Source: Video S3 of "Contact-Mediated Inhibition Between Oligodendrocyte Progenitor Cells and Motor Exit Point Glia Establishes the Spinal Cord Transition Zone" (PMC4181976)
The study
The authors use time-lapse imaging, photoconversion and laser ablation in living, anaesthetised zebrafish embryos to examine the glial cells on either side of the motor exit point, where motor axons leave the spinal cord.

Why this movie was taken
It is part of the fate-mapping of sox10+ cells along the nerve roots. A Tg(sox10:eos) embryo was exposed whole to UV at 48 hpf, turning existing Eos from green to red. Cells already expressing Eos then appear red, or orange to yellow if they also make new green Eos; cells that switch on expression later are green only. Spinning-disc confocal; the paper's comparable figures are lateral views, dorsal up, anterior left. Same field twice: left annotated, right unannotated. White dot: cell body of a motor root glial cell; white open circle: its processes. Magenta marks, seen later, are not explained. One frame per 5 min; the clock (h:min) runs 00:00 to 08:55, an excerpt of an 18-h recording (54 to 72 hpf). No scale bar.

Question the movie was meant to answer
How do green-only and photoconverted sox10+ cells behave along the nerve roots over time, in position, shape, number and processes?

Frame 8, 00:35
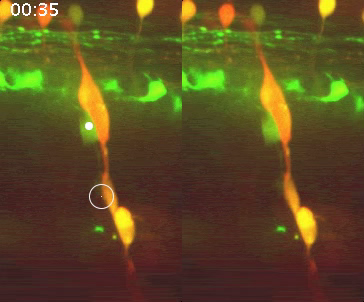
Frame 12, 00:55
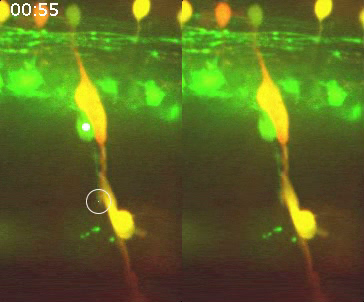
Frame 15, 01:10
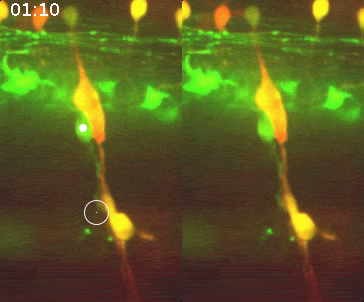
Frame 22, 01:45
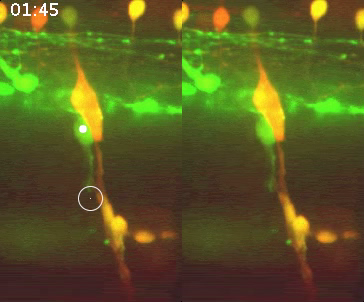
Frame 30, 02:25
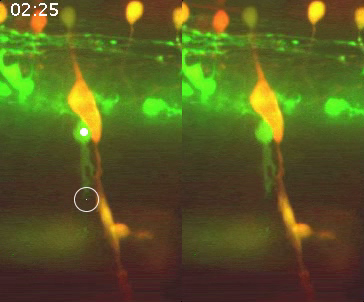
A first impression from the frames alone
A late expresser in the cord dwells beside the exit point, then leaves dorsally. Seen: late-expressing cell material lies just posterior to the upper group from the early frames and becomes frayed at about frames 25-34. A compact body with a dorsal process appears in the same place at frames 36-37 and reaches the longitudinal fibres by frame 41. No cell exits. If these are one cell, it waited near the exit for hours and then turned away quickly. Established by other work cited in my summary: motor exit point glia repel oligodendrocyte progenitors. Inference: this could be a natural turn-away event, although no contact with the motor root glial cell is resolved and ordinary migration would look the same. The vacated region is close to the one later crossed by the posterodorsal process.

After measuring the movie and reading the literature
Cord glial precursor lingers, then migrates up
A young glial cell in the fish spinal cord lingers near a nerve root and then moves quickly upward behind a leading process, as four other cells away from any root also did in two movies, so nothing shows that the exit turned it away.

What cannot be tested comes first: this movie has one root, no OPC marker and only projections, so neither the cause of departure nor an effect of the root on dwell time can be measured. The evidence is one cell at the root and four comparison cells.

The second half of the observation is firm. Tracked backward from its resting place among the longitudinal fibres, a green-only cell returns without a large jump to a spot just posterior to the converted group and stays there back to frame 22. It sends a thin process dorsally at frames 34-35, before its body becomes compact and bright, then moves about 41 px in 15 min. Its site falls to background, so nothing comparable was left behind. The departing body is very probably the dwelling body.

The first half is weaker. The object in frames 1-17 lies about 20 px further dorsal, shrinks, and diffuse material then appears lower; the tracker cannot bridge this. One cell or two both fit, and the supported dwell is 70-85 min. The upper converted group also partly vanishes at frames 39-41, so size and brightness are not reliable.

The turn-away interpretation is not supported. No contact is resolved and the root glial body is about 35 px away. Of five dorsal departures seen in two movies, four were away from any root: two anterior cells here and two in Video S6. Both S6 departures come after the root glia disappear, at a clock jump from 190 to 240 min. Against this: S6 is laser-injured, many ventral cells never left, the denominator was not counted, and Video S1 shows no dorsal departure in the frames sampled, only an OPC sliding along the ventral edge. OPCs exiting at an ablated S6 root show that root glia matter for exit, which is the paper's point, but not for dorsal departure.

The source paper describes OPC processes that touch root glia and retract, and OPC exit after ablation; this cell is not described in the passages and figures I examined. The nearest known work, PMC8473979, records dorsal OPC migration at the same age and view. PMC7886336 reports normal OPC migration where motor nerves were ablated and no MEP glia emerged.

I conclude, at about 80%, that this is routine dorsal OPC migration. What remains new is a single cell's pause beside a root, of unknown meaning.

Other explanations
(1) Turn-away caused by motor root glia, about 5%. For: near the root in projection; the source paper shows OPC processes retracting after contact. Against: no peripheral process or contact resolved, about 35 px from the root-glia body; 4 of 5 similar departures were away from roots, 2 of them after ablation. Sampling typically lasts no longer than 10 min, so 5-min frames could miss it: not excluded.
(2) Two cells rather than one. About 45% for the link f1-17 to f22 (track lost); about 10% for f22-41 (continuous position and emptied site). Compatible with ordinary migration.
(3) Depth or projection artefact as the whole event, about 5%: something changes in the converted group at f39-41, but the body moves progressively f36-45 and stays dorsal.
(4) Another late sox10+ cell type, not an OPC, about 10%: no marker here.

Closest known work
Nearest: PMC8473979 (Met and OPC migration; opened by passages). Same: zebrafish, lateral time-lapse 55-74 hpf, ventral OPCs migrating dorsally. Different: olig2:egfp and population counts; the passages read do not treat dwell beside an exit. Left as new: only that one such cell spent 70-85 min beside a root first, n = 1.
PMC4181976 (source; opened): OPC processes contact root glia and retract; a process event, not a body leaving dorsally.
PMC7886336 (opened by passages): MEP glia restrict OPCs; where motor nerves were ablated and no MEP glia emerged, OPCs in the cord developed and migrated normally.
PMC6180284 (abstract only): OPC migration toward the dorsum imaged in vivo.
PMC10562931 (opened by passages): nothing relevant returned.

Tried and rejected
Stage drift: references move only a few px over the relevant frames. Residual body at the site as evidence for two cells: the site falls to background. Brightness as Eos onset: rejected because of saturation, contrast editing and the f39-41 change. Single-track continuity to frame 4: failed at f21. The left-cell track merges and splits between adjacent cells (f48-49, f55-56), so those two departures rest on the montage plus the f59-62 track. The later rise at the vacated site (f82 on) mostly follows the control background, so it is not evidence for the posterodorsal process. A pre-ablation departure rate in S6 was not scored.

